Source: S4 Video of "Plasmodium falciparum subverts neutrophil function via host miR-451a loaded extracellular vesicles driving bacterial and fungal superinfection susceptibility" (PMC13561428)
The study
The authors collect extracellular vesicles (EVs) released by cultured human red blood cells infected with the malaria parasite Plasmodium falciparum, give them to neutrophils freshly isolated from healthy donors, and test what the vesicles do to neutrophil migration, collective behaviour and handling of microbes.

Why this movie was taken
It is the EV-treated condition of an assay in which live Candida albicans (strain SC5314) is micro-patterned on glass in round clusters, nominally about 100 µm wide, and neutrophils are added at 2.5 x 10^6 cells/mL. Companion movies show C. albicans without neutrophils and with untreated neutrophils. Blue: neutrophil nuclei (Hoechst). Magenta/violet: C. albicans (far-red fluorescent protein according to the methods; the caption calls it a violet dye). Single panel, time-lapse with a 10x objective, one frame every 5 min, 120 frames; the printed clock runs from 00:00 to 09:55 h:m. Scale bar 50 µm according to the caption.

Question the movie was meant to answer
How do EV-treated neutrophils behave in the presence of a C. albicans cluster, and what happens to the fungus over about 10 h?

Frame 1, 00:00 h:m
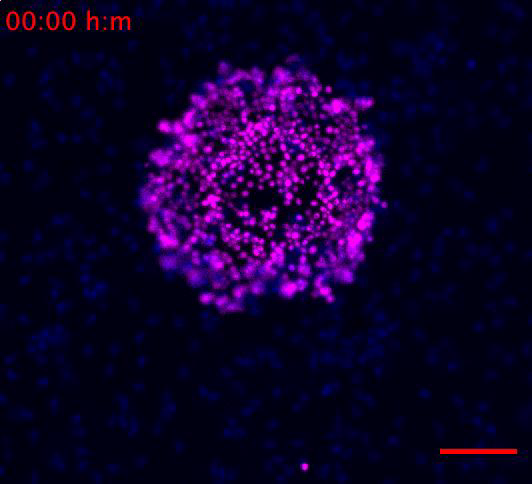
Two living opponents share this dish: *Candida albicans*, held in a round patch on glass, and human neutrophils pre-exposed to vesicles from *P. falciparum*-infected red cells. Neutrophils normally sense fungal wall sugars and complement fragments, crawl up the gradient, and relay the alarm with lipids such as LTB4, so that first arrivals recruit others into a swarm. They engulf yeast, and they attack filaments too long to swallow with oxidants, granule proteins and sometimes extracellular DNA. *Candida* counters by switching from yeast to hyphae; printed clusters without neutrophils have been seen to start germinating within 30 min (PMC7184738). The experiment asks whether EV-treated cells still gather and contain that growth; the untreated and fungus-only movies are needed to attribute any difference to the vesicles.

At the start the fungus is in yeast form: the patch, about 160 µm across by the scale bar and so wider than the nominal spot, consists of separate round cells a few micrometres wide, with no resolvable filaments. Most neutrophils are still dispersed, their faint Hoechst-stained nuclei scattered around the patch. Some have probably already reached its rim, where nuclear signal is stronger than outside and overlaps larger, blurred fungal clumps, roughly neutrophil-sized. Those clumps could be yeast being gathered or engulfed, or simply aggregated yeast lying out of focus; one frame cannot decide.

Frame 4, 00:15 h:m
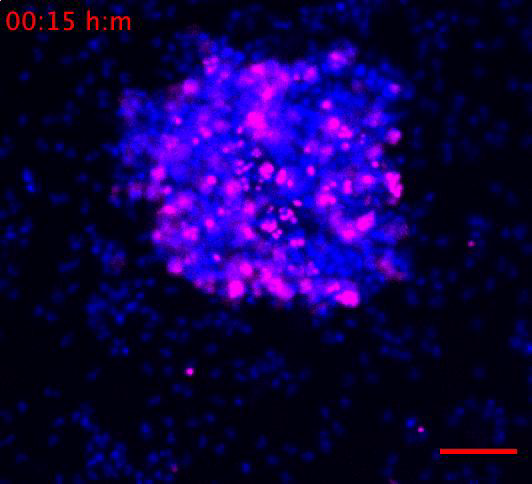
The EV-treated neutrophils have swarmed the patch, invading from the rim to the centre in about 15 minutes. By 00:05 nuclei fill a ring around a core of free yeast roughly 70 µm wide. By 00:10 that core has nearly closed, so the front advanced about 5 µm/min, plausible for neutrophils crawling while they pick up prey. Nuclear signal then keeps building across the patch, suggesting continued recruitment, possibly through LTB4 relay. Dispersed nuclei brighten too, so settling and Hoechst uptake probably contribute.

As the front passes, separate yeast become neutrophil-sized clumps, and a few near the centre still resolve as tight groups of several yeast. This favours gathering and probable phagocytosis over the out-of-focus aggregates I considered earlier. The blurring suggests that loaded cells are piling up above the glass.

The fungus shows no filaments yet, and the loss of single yeast reports capture, not killing. The vesicles clearly have not abolished swarming.

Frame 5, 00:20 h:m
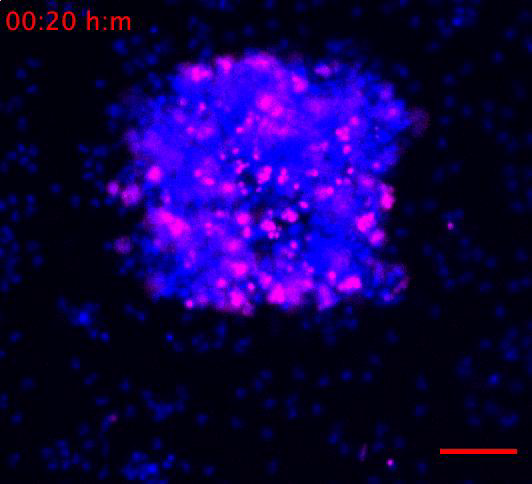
The swarm is shifting from invasion to packing: neutrophils already cover the patch, and they now crowd into a thicker, more continuous mass. Hoechst signal merges into a haze in which few single nuclei resolve, as expected if cells are stacking above the glass, although continuing dye uptake could add to it. The outline is rearranging more than growing. The ragged upper margin has drawn in and an indentation has opened on one flank, which probably reflects neutrophils pulling on one another and on their prey.

A few tight yeast groups at the centre have barely moved and still border small gaps poor in nuclear signal, so the last of the core is closing slowly. These yeast may still be stuck to the glass, or held by neutrophils that have stopped crawling. At the rim, neutrophil-sized fungal clumps change position, consistent with loaded cells moving, though 5-minute steps prevent certain tracking. No filaments are resolvable, and killing remains untested.

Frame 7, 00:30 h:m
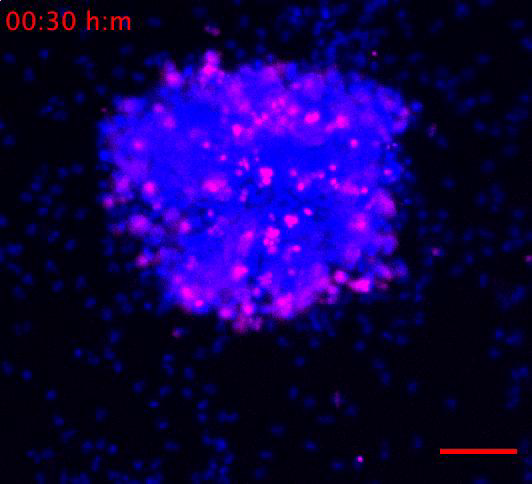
The swarm stays mobile while holding its prey: neutrophils keep reshaping its margin and finish filling its core. One flank bulges outward by 00:25 while the margin below it withdraws, and by 00:30 loosely packed cells, some with fungal signal, have refilled that notch. The indentation on the opposite flank also becomes shallower, so the drawn-in margin I described was a passing rearrangement, not the start of steady compaction.

Nuclear signal now closes most of the central gaps around the same tight yeast groups, which hold their positions and stay bright. Many fungal clumps elsewhere look dimmer and more diffuse. Because the central yeast keep their signal, general bleaching is unlikely; loaded neutrophils have probably risen out of focus or been covered by others. Digestion is possible but not shown.

Neutrophils remain plentiful outside, and a loose crowd gathers beside one margin, perhaps newly recruited. No filaments are resolvable.

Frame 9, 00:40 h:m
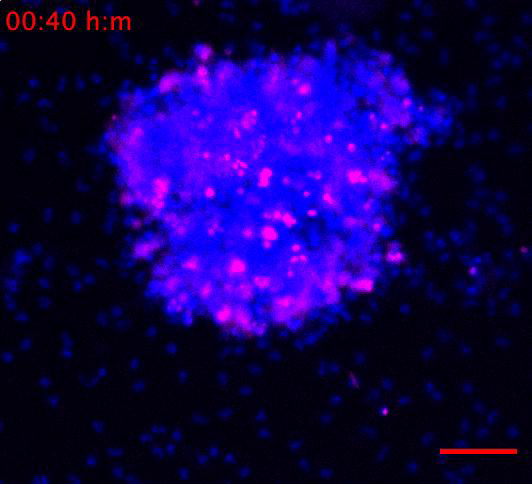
The swarm is still recruiting. The loose crowd of neutrophils beside the upper margin thins by 00:35 and is mostly gone by 00:40, as the adjacent flank fills out, so those cells probably joined the mass, as I suspected. From that flank a lobe of fairly distinct nuclei, with only a little fungal signal, extends about 25 µm beyond its earlier edge. It could be arriving cells docking onto those already there, or members pushed outward; the opposite flank meanwhile withdraws slightly. This fits continued turnover at a mobile rim.

Outside, a few small fungal signals shift by roughly 15 to 40 µm per frame in differing directions, one moving away from the swarm. They are probably yeast carried by neutrophils, although loose yeast drifting in the medium would look similar. Containment is therefore dense but perhaps not complete.

The central yeast groups hold position and brightness. No hyphae are resolvable, though buried germ tubes could be missed.

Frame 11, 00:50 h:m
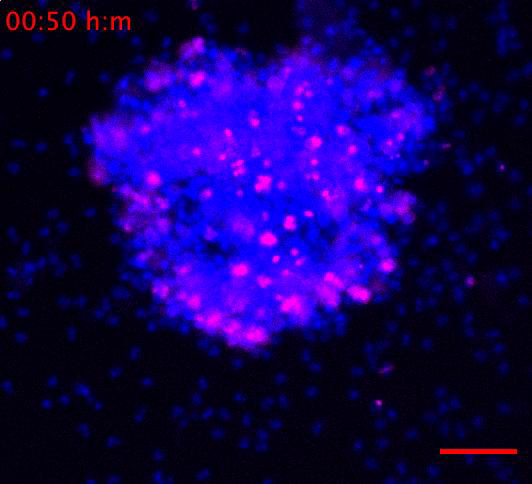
The swarm is loosening in places while its rim keeps working outward: neutrophils are redistributing rather than settling into a sealed plug. Toward one flank, nuclear-poor gaps roughly one or a few neutrophils wide open by 00:45 and remain, changing shape, at 00:50. Individual nuclei around them become easier to resolve. Because little fungal signal fills the gaps, the layer has probably thinned as cells crawled sideways or upward, rather than being displaced by growing fungus.

The outer edge of that flank advances about 10 µm, and fungal clumps gather along the lower rim. Loaded neutrophils probably carry or push prey outward. The lobe has thickened while its tip has drawn back, which favours docking and integration of the arriving cells.

The main central yeast groups keep their arrangement, with only a small shared shift that could be stage drift. Several small fungal signals now lie just outside the upper flank, so containment still looks leaky. No hyphae are resolvable.

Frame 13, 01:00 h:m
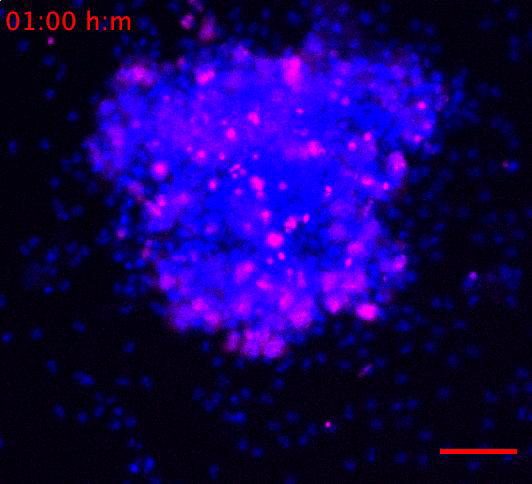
The swarm is pinching into two lobes and shedding prey-laden cells, so the neutrophils still hold most of the fungus but not as one stable plug. Fungal clumps leave one flank by 00:55 and its notch deepens, while the opposite flank draws inward, leaving a fringe of scattered nuclei. Neighbouring cells refill many of the earlier gaps, which fits crawling and competing pulls better than fungal growth.

At the upper rim, two neutrophil-sized fungal clumps separate by 00:55 and remain just outside at 01:00; others protrude at the lower rim. Loaded neutrophils probably carry them, strengthening the case for leaky containment.

Two central yeast groups shift a few micrometres in opposite directions, so stage drift alone no longer explains their movement; neutrophils are probably tugging them. Outside, a short, elongated fungal signal keeps moving and turning. It could be a budding yeast, an early germ tube or motion blur, so hyphal growth remains unproven.

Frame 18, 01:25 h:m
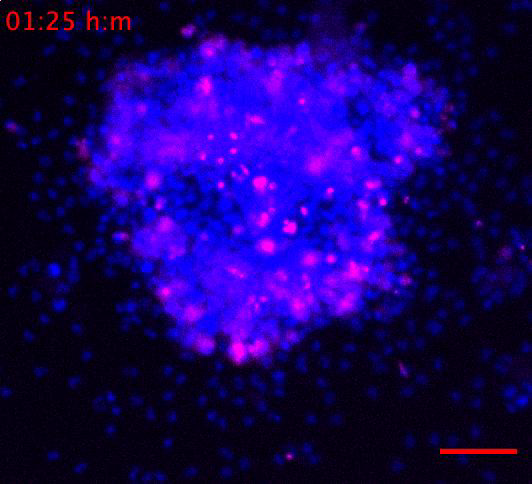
The swarm is thinning across its waist without coming apart, while it recaptures some of the prey it had let slip. Between its upper and lower lobes, neutrophils thin out from 01:15 until single nuclei resolve across a band reaching toward the centre, yet the mass stays in one piece and its total area hardly changes. On that flank, a compact cluster about 35 µm wide, with diffuse fungal signal, rounds up beside the band and persists. Neutrophils probably pull toward several local centres, perhaps held by adhesion and prey-driven LTB4 signalling. The band contains little fungal signal, again arguing against growing fungus as the cause.

The loaded clumps at the lower rim move outward at 01:05 but are drawn back by 01:15, and one of the two upper clumps rejoins the rim. What I called shedding was therefore partly reversible, though some fungal signals still roam outside.

The main central yeast groups largely hold. The elongated signal outside keeps turning but stays roughly 10 µm long, so it gives no clear evidence of hyphal growth.

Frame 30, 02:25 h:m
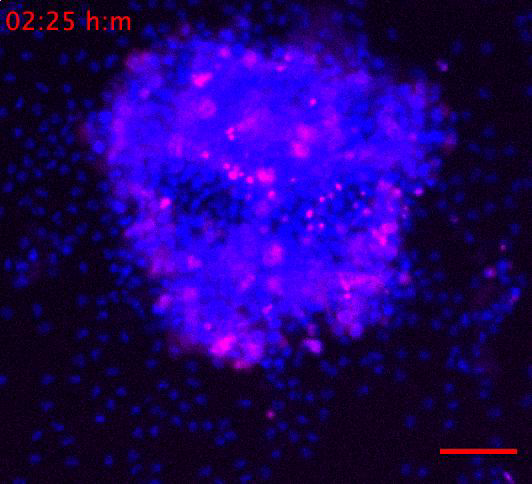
The swarm has reached a steady overall size, about 43,000 µm², while its neutrophils keep rearranging inside it. The compact cluster merges with the lower lobe, and cells carrying diffuse fungal signal bridge the flank notch, leaving the thin band as a nearly enclosed patch of resolvable nuclei. Outside, nuclei beside that flank become more numerous by 01:55 and then fall back, so arrivals and departures may roughly balance. Neutrophils there also cover less ground between frames than in the first hour, an early sign that the response is settling.

A central yeast group that had stayed tight loosens from about 01:55 and ends as several small points. Neutrophils are probably pulling it apart or dividing it among themselves; partial digestion is possible. At the lower margin a cleft opens by 01:55, and a prey-laden clump lingers beside it through 02:25, so containment remains incomplete.

Roaming fungal signals stay short and no filaments are resolvable. In the fungus-only movie, filaments already surround the patch by about this time on its printed clock, so restraint is plausible. But those filaments are seen in transmitted light and carry almost no detectable far-red signal yet, so their absence here is weak evidence.

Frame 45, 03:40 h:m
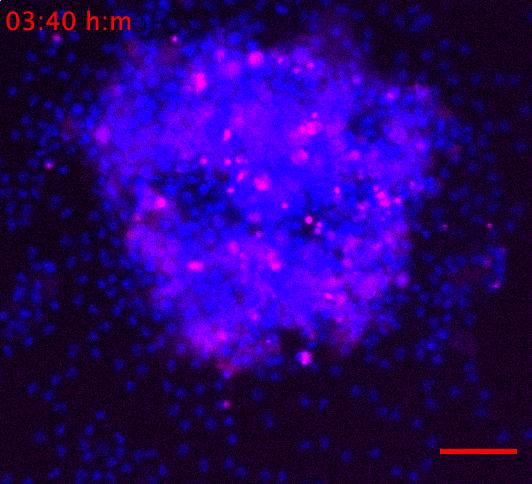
The swarm has entered a maintenance phase: neutrophils hold the fungus in a mass of nearly constant footprint, about 5% larger than at 02:25, and they are moving less. Nuclear patterns now change more slowly from frame to frame inside the swarm, and neutrophils outside shift a median of only about 3.5 µm in 5 min. The thin band on one flank persists throughout, although its nuclei rearrange. It contains little fungal signal, so neutrophils there probably have less prey to hold them than in the thicker lobes. A second nuclear-poor gap opens in the opposite upper lobe by about 03:15 and remains, again without obvious fungal growth filling it.

The central yeast groups continue to disperse into separate points and small clumps, some beside a small gap, consistent with neutrophils tugging or redistributing prey. Some rim clumps fade, which could mean burial, movement or digestion; persistent bright yeast elsewhere show that any clearance is incomplete, and the summed fungal signal has not fallen.

The prey-laden clump stays in the lower cleft, and a few small fungal signals remain outside the flanks, keeping containment leaky. No filaments are clearly resolvable, but young filaments in the fungus-only movie are almost invisible in the far-red channel, so this neither shows restrained growth nor establishes killing or a vesicle effect.

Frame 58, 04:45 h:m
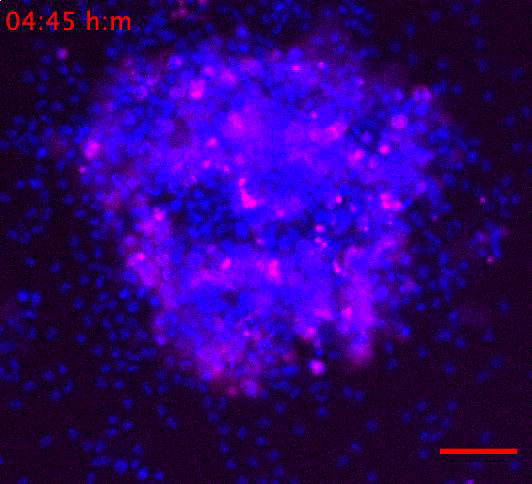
*Candida* may be starting to filament inside the swarm while its neutrophils thin out across the middle. From about 04:10 a thin, straight fungal streak roughly 20-25 µm long crosses the lower mass and is still traceable, more faintly, at 04:45. Its straightness and persistence favour a hypha over a loaded neutrophil, though a line of small yeast could look similar at this resolution.

The thin band on one flank broadens and links, through loosely packed nuclei, with the gap near the centre, so a sparse zone now nearly separates the upper and lower masses. Nuclei also become easier to resolve in the upper lobe, suggesting that cells are spreading or leaving the stack. In the lower mass, fungal signal gathers into narrower strips along both flanks, which could be clinging loaded neutrophils or fungal growth.

Several central yeast points regroup into a bright, bent clump about 20 µm long, so the dispersal I described was partly reversible. It looks like a chain of clustered yeast, but a short filament cannot be excluded. A large bright clump near the upper gap at 04:35 is gone by 04:45, more likely moved or broken up than digested so quickly. The clump in the lower cleft persists, and no filament breaks the rim.

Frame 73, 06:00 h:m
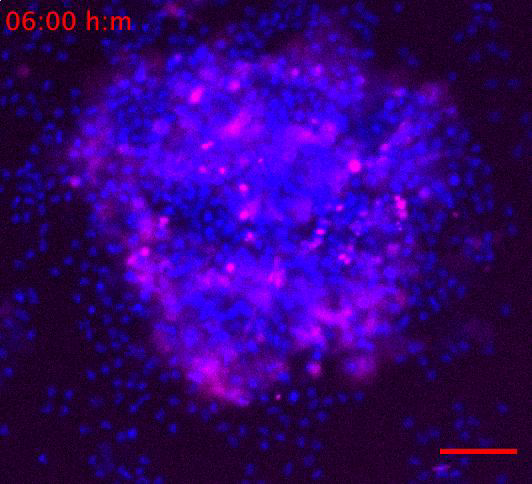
The neutrophils are coming to rest while *Candida* begins to filament within and at the edge of the swarm. Outside, nuclei now shift a median of only about 2 µm in 5 min, against 7-8 µm in the first hour, and inside the swarm their pattern barely changes between frames. Exhaustion, firm adhesion or early death could each slow them; no marker separates these.

In the lower mass a thin straight fungal streak about 20-30 µm long keeps roughly its place from 05:00 to 06:00, best read as a hypha. A faint wedge of fungal signal points outward beside the lower cleft from about 05:25, and the lower tip edges outward about 5-7 µm after allowing for drift. Some rim signal that looks like loaded neutrophils may therefore be filaments above focus.

Nuclei partly refill the sparse middle zone, so the near-separation I described has not gone to completion, while a nuclear-poor cleft widens between the upper mass and its side lobe. The bent central clump separates by 05:20 into rounded bodies, which favours clustered yeast over a filament there. A small fungal point sits beyond the lower tip and a roughly 10 µm elongated signal farther out, so containment stays leaky. Bright yeast persist, but their viability remains unknown.

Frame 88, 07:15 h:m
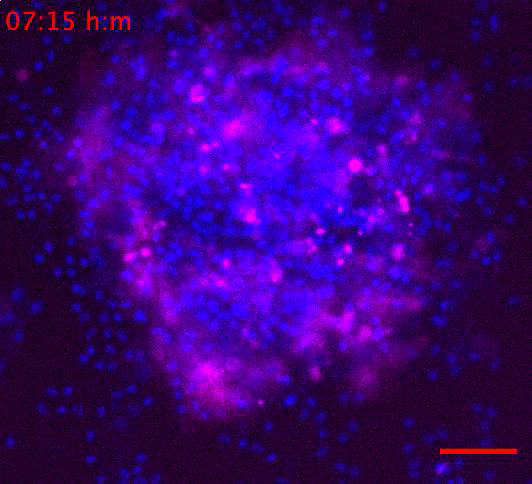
The balance is probably tipping toward the fungus: *Candida* now appears to be pushing past the swarm's rim among neutrophils that hardly move. Diffuse fungal signal widens into a fringe with few nuclei around several margins, and by 07:00 to 07:15 thin streaks roughly 15 to 25 µm long point outward from the side lobe and the flank below it. The fringe at the lower tip advances about 10 µm in 75 minutes, slower than the 0.3-0.4 µm/min of free hyphae in other work (PMC7643834) but reasonable for filaments angled above the glass. Summed fungal signal, level for hours, is now about 10% above its 06:00 value. Growth would explain this, though rising reporter fluorescence could contribute.

Nuclei in the side lobe and upper mass become sparser and their haze fades. Since the remaining nuclei barely shift between frames, death or detachment explains this better than cells crawling away; no marker separates the two. Outside the swarm, neutrophils remain nearly as numerous as at 06:00. Many central yeast points barely move, so the visible escape is peripheral.

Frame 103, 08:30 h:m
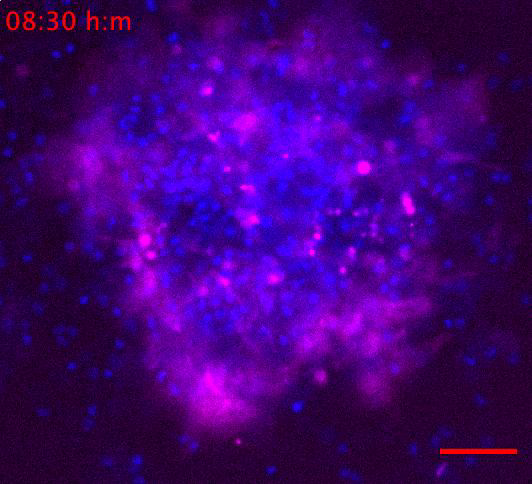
*Candida* is now outgrowing the swarm, and the fringe I called a probable escape is best read as hyphae. On the flank beside the upper lobe, a thin fungal streak keeps its direction and lengthens to roughly 35-40 µm, its tip advancing about 15-20 µm in 75 minutes; another lower on that flank gains a similar distance. Sustained, directed elongation fits polarised tip growth better than smeared prey or carriage by neutrophils. Fungal haze also expands at the opposite flank and lower tip, probably filaments above focus, and summed fungal signal gains nearly 20%.

Neutrophil cover declines across the swarm, and countable nuclei outside fall by about 40%. They disappear one by one: some stay compact and bright in place while neighbours turn into larger, dim discs and vanish. That uneven pattern points to individual death with nuclear swelling, or to detachment, more than to general Hoechst fading or a focus change. Fewer neutrophils may release the fungus, or growing hyphae may damage them; the loss away from the patch suggests that direct contact is not required.

Many central yeast bodies stay rounded, while some beside a nuclear-poor gap disperse into smaller points, perhaps fragments. Control thus looks uneven: the rim escapes, while the core shows little outgrowth.

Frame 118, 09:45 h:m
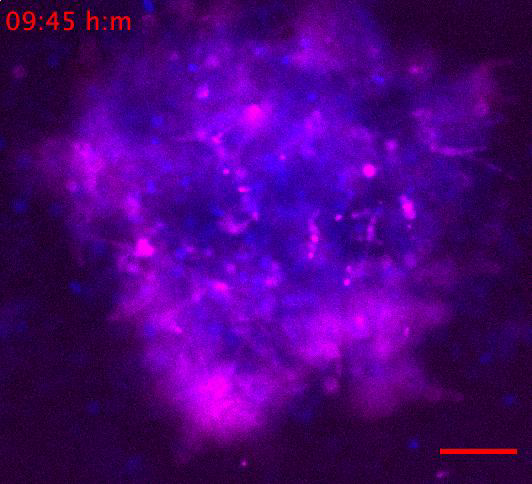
*Candida* is now filamenting at several margins and probably inside the core, while the neutrophil response fades. Tapering streaks project from both flanks, the upper side lobe and the lower tip. The long streak beside the upper lobe gains about 10 µm, and summed fungal signal rises by more than a third. A lower one swings downward about its base between 08:55 and 09:20, as a free hypha anchored at one end would.

In the core, paired yeast points become a beaded line about 25-30 µm long, and a short rod and curved bodies form nearby. These could be germ tubes or chains of budding yeast, so the core is not fully restrained either.

Nuclei lose definition inside and outside the swarm, leaving mostly haze; of those still countable outside at 08:30, about three quarters are gone. Fine fungal detail in the core stays visible meanwhile, so a focus shift is unlikely to be the main cause. Death with chromatin loosening fits best, with detachment or Hoechst loss possible. Published swarms on *Candida* lose compact nuclei as they release extracellular DNA (PMC7184738), but DNA release is not marked here. Untreated neutrophils in the companion movie lose their nuclei over the same hours, so this loss is not peculiar to vesicle treatment.

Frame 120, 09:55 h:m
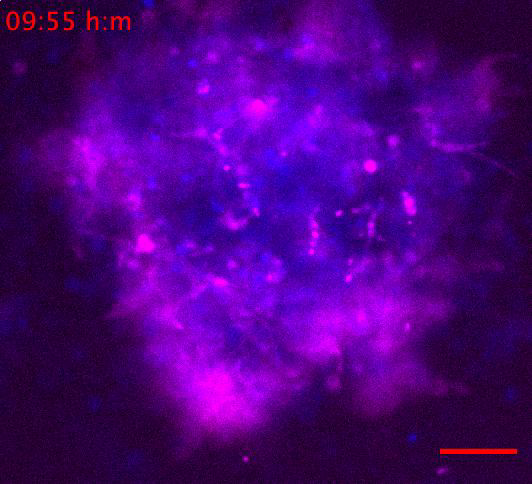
*Candida* is still filamenting as the movie ends, and the neutrophils show no sign of regaining control. Over these last 10 minutes little growth can be measured: the whole field shifts by nearly 3 µm, and once that is allowed for, the filament tips advance by about 1 µm or less, near the limit of what can be resolved. Their steadier recent pace, roughly 0.1-0.2 µm/min over the preceding hour and more, would predict just that. It is below the 0.3-0.4 µm/min reported for free hyphae in other work (PMC7643834), as expected if filaments rise out of the focal plane, or if conditions or neutrophil damage slow them.

In the core, the beaded line, rod and curved bodies hold their arrangement, so they could be slow-growing, trapped or dead; their viability is untested. Nuclei stay sparse and blurred, with no new recruitment visible.

Overall, EV-treated neutrophils swarmed within about 15 minutes and held most of the patch for hours, but did not sterilise it: at least some fungus remained alive and growing. Untreated neutrophils in the companion movie also fail to prevent late filaments, so this outcome alone does not show that the vesicles weakened control.

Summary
Neutrophils sense *Candida*, crawl to it and probably recruit one another through relayed signals such as LTB4 (known from other work). The fungus can counter by growing as hyphae too long to engulf. Here, EV-treated neutrophils invaded a patch of yeast about 160 µm wide from rim to centre within 15 min, gathering yeast into clumps and probably engulfing some. The swarm kept growing until about 01:00-01:25 and then held a nearly steady area near 43,000-45,000 µm² to 03:40.

From then on the neutrophils progressively came to rest: outside the swarm, nuclei moved about 7-8 µm per 5 min in the first hour but only about 2 µm by 06:00. A thin fungal streak, probably a hypha, crossed the lower mass from about 04:10. Fungal signal crept past the rim before 06:40: after allowing for drift of the field, the lower tip moved out about 20 µm between 00:40 and 02:25 and about 13 µm more by 06:00. Summed fungal signal, level for about 6 h, then nearly doubled by the end. From 07:15 nuclei outside vanished, and by 09:55 filaments projected from several margins and beaded lines lay in the core.

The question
The movie answers the descriptive question well for swarming and late fungal escape. EV-treated neutrophils swarm quickly (00:00-00:40), cover the fungus and hold most of it for hours, but motion fades from about 02:25 to 06:00. Filaments lengthen past the rim at roughly 0.1-0.2 µm/min (07:15-09:55), so at least some fungus survives and grows.

It does not show how much was killed, nor exactly when germination began. In the fungus-only movie, filaments spread within the first hours in transmitted light, yet almost no far-red signal appears outside the patch until after 5 h on its printed clock, so far-red alone misses young filaments.

The untreated companion is similar in outline: a fast swarm, neutrophils at rest by about 06:00, filaments past the margin by about 07:50, and loss of nuclei by 09:00-09:55. Its swarm opens into separate lobes by 01:25, while the EV-treated one stays in one piece. But its starting patch is smaller (about 125 µm) and there is one cluster of each, so no difference can be credited to the vesicles without replicates.

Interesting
1. Nuclei disappear one by one, some swelling into dim discs beside bright neighbours, while core fungal detail stays visible. This favours cell death or detachment over simple Hoechst fading. It also occurs in untreated cells and far from the patch, so neither vesicles nor contact with fungus need be the cause. Extracellular DNA release is a candidate: in published swarms it accompanies loss of visible nuclei (PMC7184738). A membrane-impermeant DNA dye and wells without fungus would test this.

2. Neutrophils stop moving hours before they vanish and before hyphae clearly breach the rim. Arrest could let hyphae escape, or simply mark ageing cells in culture. The order is clear, its cause is not. Test by adding fresh neutrophils at 5 h, with viability dyes.

3. Escape is first clear at the rim, while core yeast stay rounded longer and later form beaded lines. Crowded neutrophils may restrain the core through oxidants or nutrient depletion; poor visibility there could mimic this, and the early streak in the lower mass warns that hidden growth is possible. Confidence is low to moderate. Test with confocal stacks, a cell-wall dye, a hypha-specific reporter and NADPH oxidase inhibition.

